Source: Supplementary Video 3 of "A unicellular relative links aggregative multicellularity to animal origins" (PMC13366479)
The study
The authors work with Ministeria vibrans, a marine, free-living, bacteria-eating filasterean (a close unicellular relative of animals). They grow it with different bacteria and ask how the cells behave as populations, and what this may say about the origin of animal multicellularity.

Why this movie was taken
It is the long-term recording of the monoxenic culture, that is, M. vibrans strain Tong (ATCC 50519) with a single bacterial species, Thalassospira lucentensis, after dilution into fresh growth medium. No drug is mentioned for this culture. The view is a single greyscale panel with no fluorescent marker mentioned; darker areas are not labelled. The methods describe such imaging in ultra-low-attachment 96-well plates with a 4x objective on an automated imager. The printed clock runs from 0 h to 1428 h, about 60 days (the caption's "1,140 h" seems to be a typing error for 1,440 h). About 120 distinct frames suggest roughly 12 h per step, but the interval is not stated. Scale bar 1000 µm.

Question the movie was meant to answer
How are the cells arranged in the well over about two months, and does that arrangement change with time?

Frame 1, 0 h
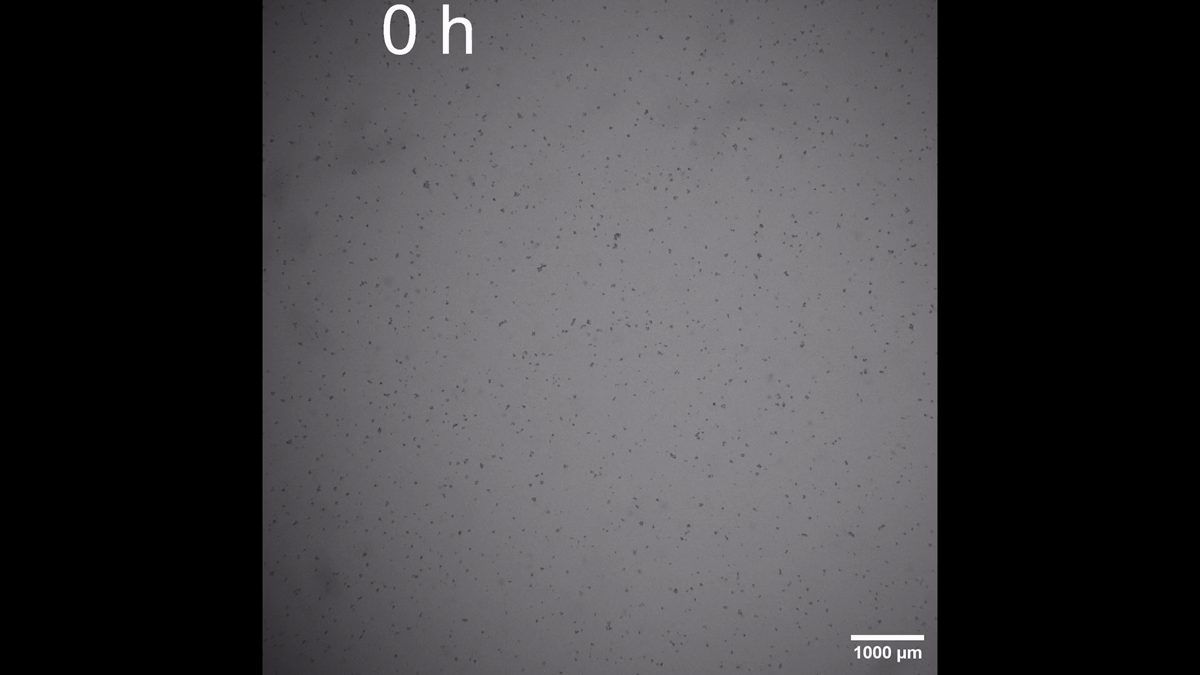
Ministeria vibrans is a filasterean, a single-celled relative of animals, sharing this well with its only food, the bacterium Thalassospira lucentensis. Each cell is a sphere only a few micrometres across, with thin, stiff, radiating arms that can touch bacteria, neighbours and surfaces; it engulfs bacteria and divides. Bacterial growth on the fresh medium should therefore fuel Ministeria growth, until nutrients and then prey run down. With an ultra-low-attachment floor, cells have little to grip except each other and bacterial material. The experiment asks whether a growing and then ageing population stays dispersed or gathers into groups, and whether those groups last. In another filasterean, Capsaspora, cells aggregate actively (PMC3870316), so this is a real possibility here.

Just after dilution, the population is sparse and scattered, with several hundred small dark bodies across the field and no large assembly. Most are about 35-45 µm wide by the scale bar. The bar may overstate sizes, because it makes the field about 9 mm across, wider than the floor of a standard 96-well plate. Even at a third of that width most would be too big for single cells, and several are irregular or lobed. They are probably small clumps of Ministeria, perhaps with bacteria, carried over from the parent culture or formed while settling. Single cells and bacteria would be barely visible at this magnification, so the clear space between clumps need not be empty.

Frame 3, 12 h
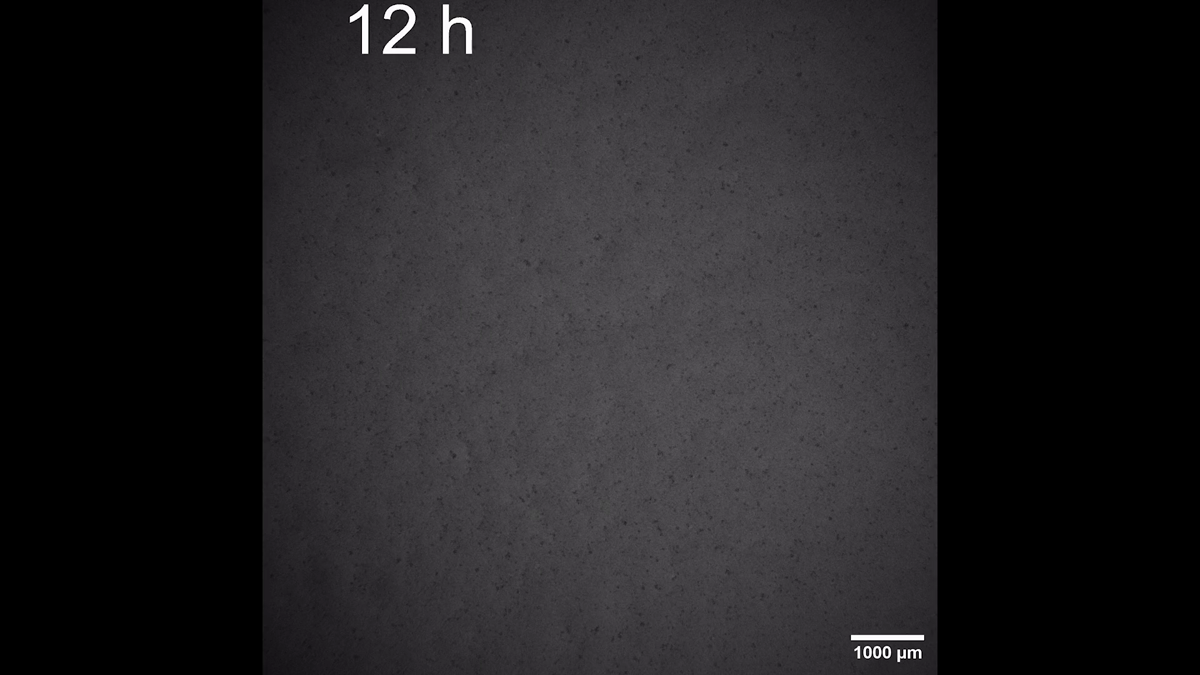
The population is still dispersed after 12 h, with no large assembly, but more and finer specks now cover the floor, closer together and fainter than the lobed clumps of the start. Ministeria cells still suspended at dilution are probably settling, while some carried-over clumps may be loosening. In companion recordings of the same strain and bacterium, taken more often, specks also multiply within a few hours, even with aphidicolin, a blocker of DNA replication, so division is not needed to add them. Loose bacterial flocs could be among them, and a focus change could make all of them look smaller and fainter.

The medium between the specks is now about half as bright and finely grained. The companion cultures also darken during their first hours, which makes a chance exposure change less likely, and one of them does so with Ministeria division blocked. Bacteria can go through several doublings in 12 h, so a Thalassospira bloom clouding the well is a likely cause, with unresolved cells on the floor adding to it. If the bloom is real, this is the prey-rich phase, with growth of the predator expected to follow.

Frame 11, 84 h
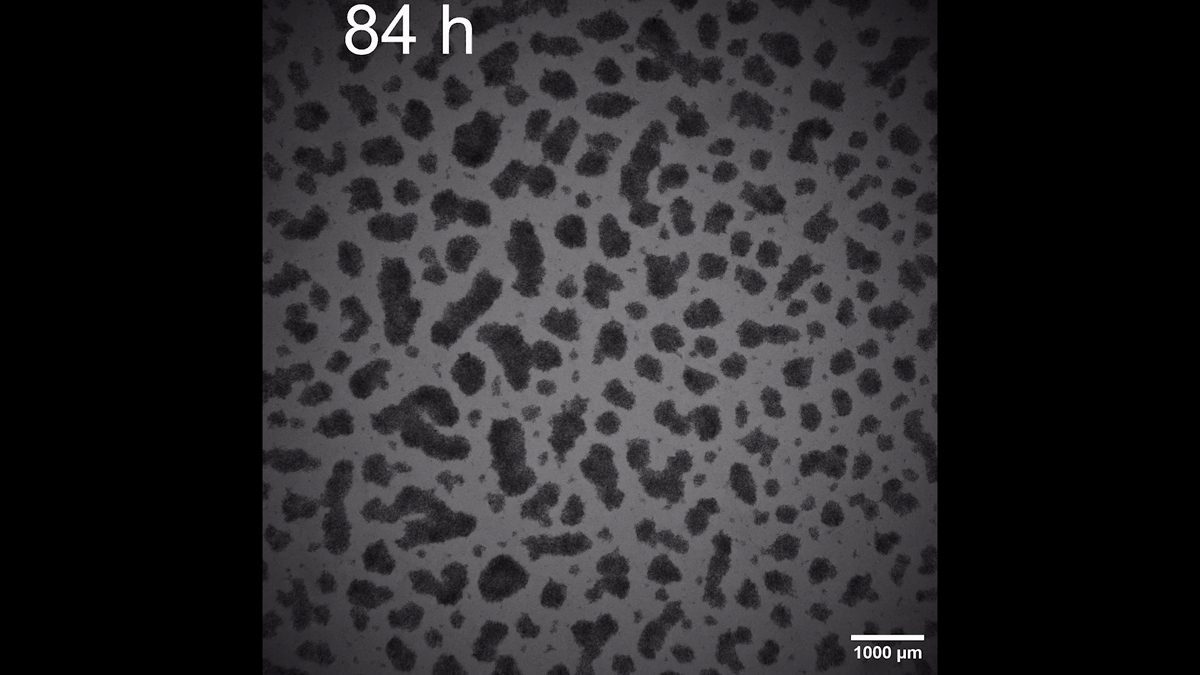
Ministeria has switched from a dispersed population to a field of large aggregates. The specks nearly vanish by 24 h, leaving a fine, even grain that fits cells spread thinly over the floor. By 36 h roughly a thousand loose clumps, mostly 70-100 µm across by the scale bar, have appeared everywhere, so cells already present must largely have come together. In a companion recording of the same culture, clumps condense out of such a grain within an hour or two, and aphidicolin-treated cells still aggregate, so division is not required. Capsaspora also aggregates with division blocked (PMC3870316). Cells probably grip each other with their arms, and bacterial flocculation could contribute.

Between 48 and 72 h the clumps become fewer, much larger and denser, so neighbours probably merge while cells inside feed and divide; the drug-treated aggregates stay smaller and looser. Many stay lobed or elongated, some over 1 mm long, suggesting that joined clumps do not readily round up. By 84 h they largely keep their places, yet they darken and the area they cover rises by about a sixth in the last 12 h. Rearrangement has slowed, but growth or recruitment has not. The medium between them has brightened, consistent with grazing or capture of the suspected bloom.

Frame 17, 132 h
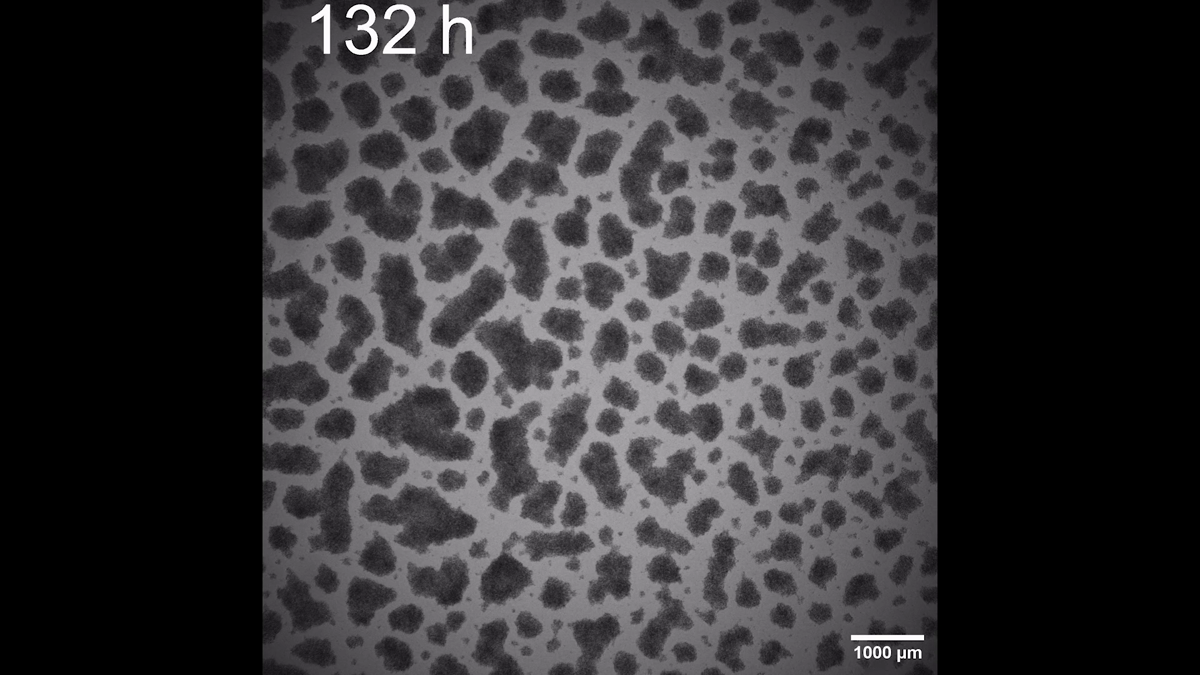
The aggregates keep growing outward and join the neighbours they reach. The area they cover rises by about a fifth, most of it by 108 h, and most joining happens by then too. Clumps that barely shift position close the narrow gaps between them, as where two rounded clumps fuse with a wedge-shaped neighbour, and a deep cleft in one large hooked aggregate fills in. After that, expansion nearly stalls.

Ministeria cells probably divide within or at the rim, while stragglers and bacteria attach. Flattening alone does not explain the wider outlines, because nearly all the cores also darken against the medium up to 108 h, so opaque material is being added. The cleft fills with paler, presumably thinner material, which fits new cells extending inward from its sides.

Joined aggregates keep their lobes for a day or more instead of rounding up, so cells probably hold their neighbours firmly, by arms or sticky material, and rearrange little. The late slowdown may reflect dwindling prey, but bacteria cannot be counted here.

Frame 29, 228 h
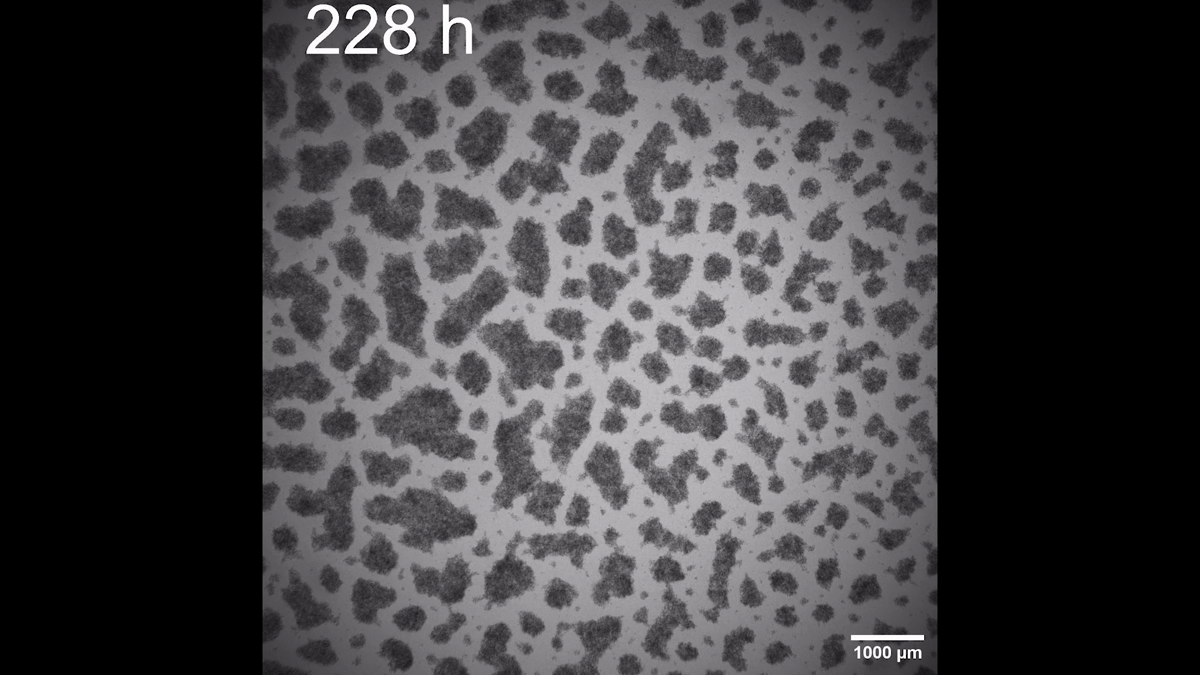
The aggregates have stopped expanding and now hold together as lasting structures, while their interiors pale and become uneven. Over four days nearly every clump keeps its place, lobes and neighbours, with only small local changes, such as two mid-sized clumps near the centre coming into contact. This supports the growth plateau suspected at 132 h and shows that aggregation is not a brief episode: cells remain attached to each other or to shared sticky material well after assembly.

Inside, the smooth dark mass of nearly every group pales gradually and turns mottled, most clearly from about 192 h, and the rims look more ragged. Cells regrouping into denser and thinner patches could give the mottling, but not all of the paling: the total darkness of the aggregates falls by about 15% while the area they cover shrinks only slightly. Some light-blocking material is probably being lost, perhaps trapped bacteria that Ministeria eats, or cells that shrink or die as prey runs low. Focus could exaggerate the graininess. The medium does not fill with specks, so wholesale dispersal is not evident, though single cells leaving would be hard to see.

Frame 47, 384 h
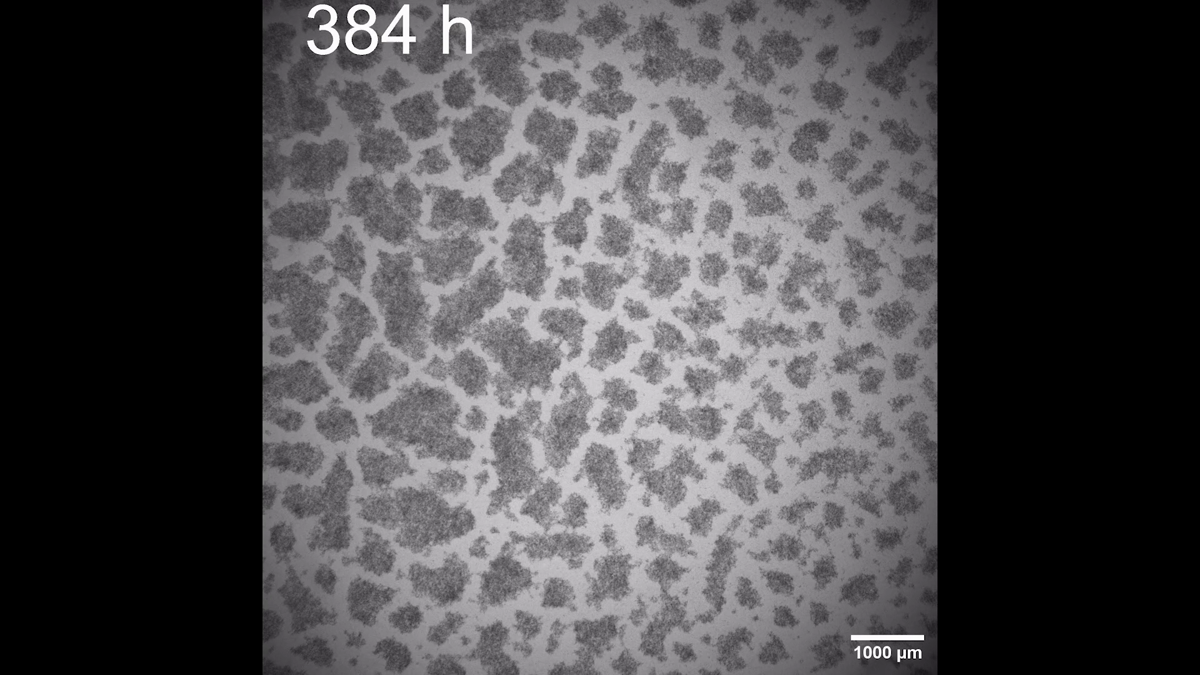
The aggregates are loosening, spreading slightly and losing opaque material where they sit, without coming apart. From 252 h onward every group grows steadily paler and grainier, fastest before about 340 h, while its rim frays and creeps outward. Gaps narrow, wisps reach between neighbours, and the notch of a V-shaped aggregate largely fills in.

Paling together with widening fits Ministeria cells easing apart and flattening the pile into a thinner layer, perhaps moving outward after remaining bacteria. Spreading alone is not enough, though: the covered area grows by about 15%, while the total darkness of the aggregates falls by about a quarter. Cells are therefore probably also eating trapped bacteria, shrinking, dying or leaving unseen. This is not vigorous growth, which should darken the mass, and a focus change may add to the graininess.

Smaller clumps pale only slightly more than large ones, but some become patchy with small fragments nearby, so a few cells may be detaching. Yet nearly every large aggregate remains recognisable in place after 16 days, so cohesion has weakened but still holds.

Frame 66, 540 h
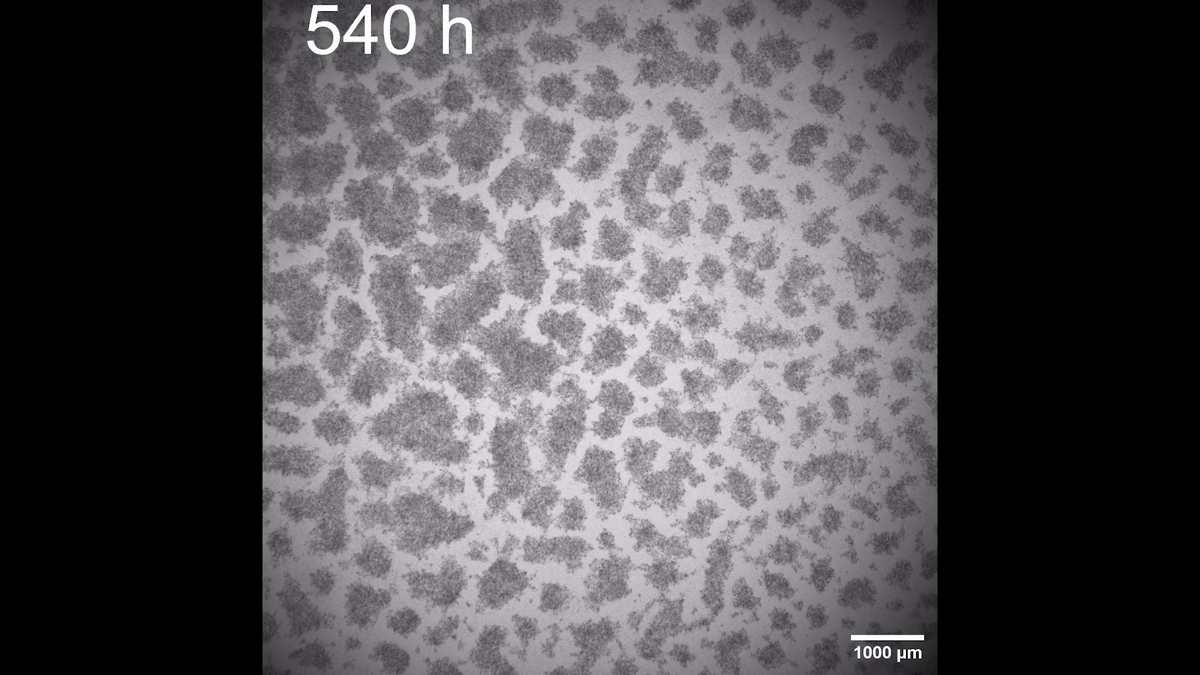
The aggregates keep loosening at their edges, and the loosened material now spans gaps between neighbours, linking them without drawing them together. The change is gradual over six and a half days. Around the long aggregates left of centre, sparse fringes are crossing the gaps by about 468 h, and by 540 h grainy bridges join several of them. Most large aggregates keep a denser core in its old place, while some small ones between them fade into thin patches.

A dense core with a sparse fringe suggests that Ministeria cells at the rim ease outward, perhaps after remaining bacteria, while inner cells stay attached. Slow division at the edge, or passive slumping of an ageing pile, could look similar. The fringes stay beside their parent clumps, so this looks like local spreading more than release of cells into the medium, though isolated cells could go unseen. Smaller aggregates on the far side change much less, so after 22 days the population is still clearly grouped.

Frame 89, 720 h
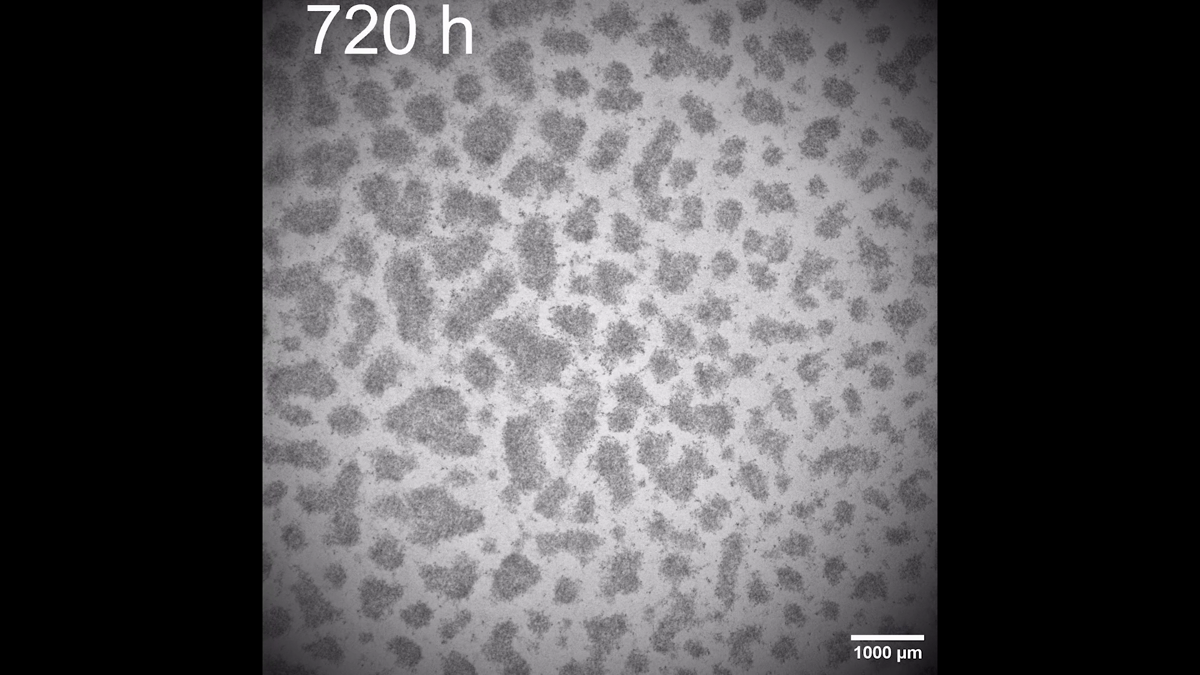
The spreading seen up to 540 h has reversed: the aggregates are losing their loose margins while their cores persist. Around the long aggregates left of centre, fringes and grainy bridges are still present at 576 h, then thin gradually. By 720 h the gaps are wider and the outlines more compact, so those bridges were not lasting fusions.

Small dark specks, most obvious by 720 h, now dot the cleared gaps. They are close to the limit of what this magnification resolves, so they could be small clusters or enlarged single Ministeria cells. Weakly held rim cells are probably detaching, or regrouping locally into these specks. Starvation and death at the rim could leave similar remnants. A return of rim cells to the cores is not supported here, because almost every core becomes slightly paler and the total darkness of the aggregates falls by about a sixth.

Nearly all large aggregates keep their shape and neighbours, apart from a small shift of the whole field. After 30 days, the population is therefore shedding or losing its edges, but remains mostly grouped.

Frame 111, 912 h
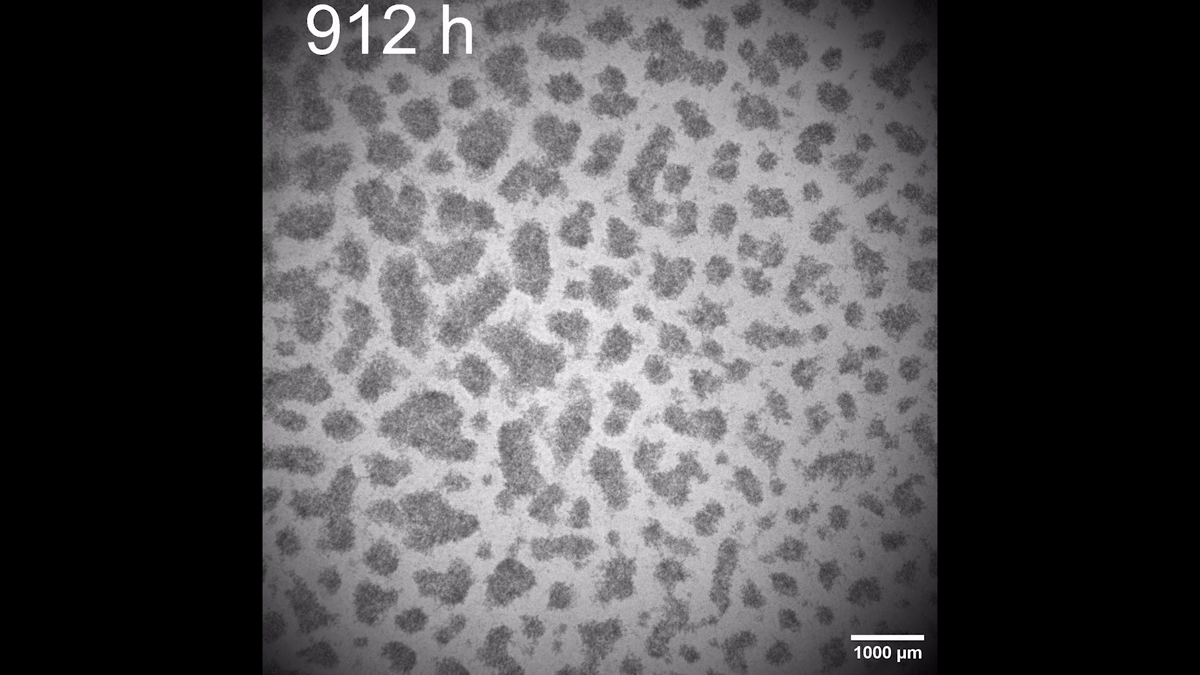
The aggregates recover part of their darkness: the loose specks around them disappear, and from about 800 h the cores become darker and more sharply bounded. Specks fade gradually, mostly between 744 and 816 h, while the large aggregates keep their places and lobes. The shedding I suggested at 720 h therefore did not start a visible breakup of the population.

Every core darkens by a similar amount while the medium around it keeps its brightness, so a darker exposure is not the cause, though a focus change could add to it. The outlines shrink only slightly while the total darkness of the aggregates rises by about a fifth, so tighter packing within a smaller outline is not enough. Ministeria cells from the margins or from the unresolved background may have rejoined the cores, cells may have divided again on prey released by dying neighbours, or resting cells may have become denser. Specks could instead have died and broken down, and no speck can be followed into a core.

Faint wisps persist beside some aggregates, so loosening is not entirely gone. After 38 days, cohesion still holds nearly every large group together.

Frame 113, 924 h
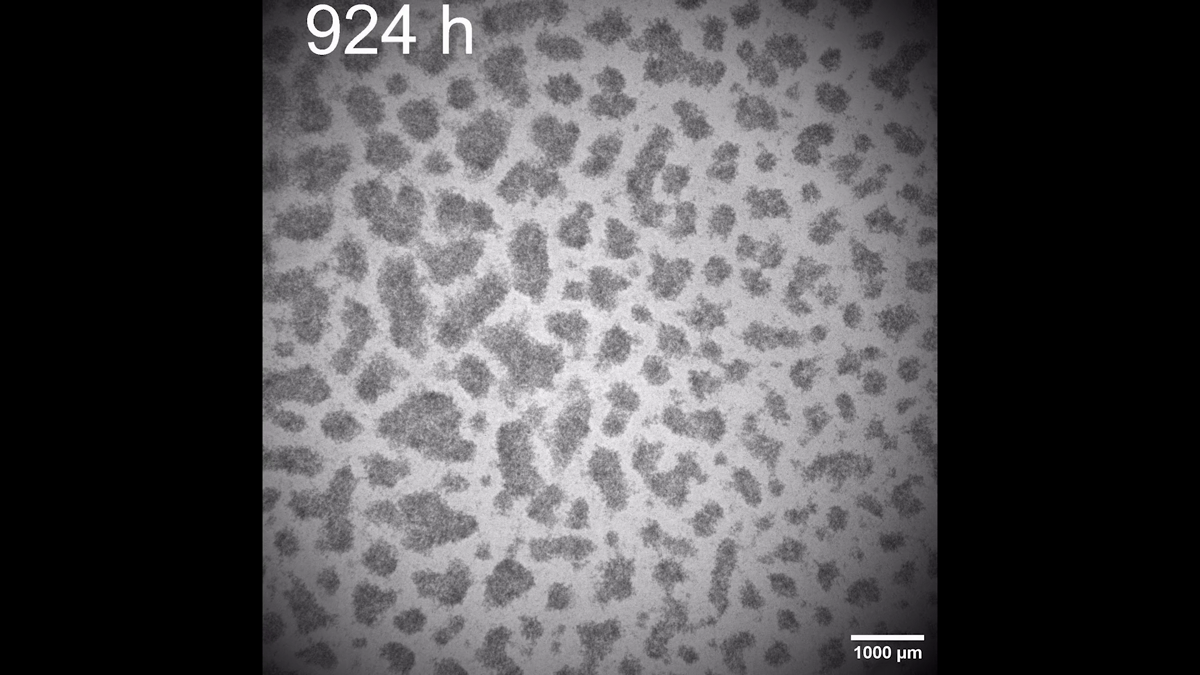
The aggregates hold steady over these 12 h: Ministeria cells neither tighten the groups further nor leave them in visible numbers. Each large aggregate keeps its lobes, core and neighbours, and the thin wisps beside some of them, such as those around the long aggregates left of centre, persist too. The consolidation seen by 912 h therefore shows no clear further progress, but it has not reversed either.

Unchanged outlines after more than 38 days suggest that cells are still held by their neighbours or by shared sticky material, with little net growth, probably because prey is scarce. Stable outlines do not prove that the cells are inactive or even all alive: slow division balanced by death, or dead cells held in a sticky matrix, would look the same at this magnification.

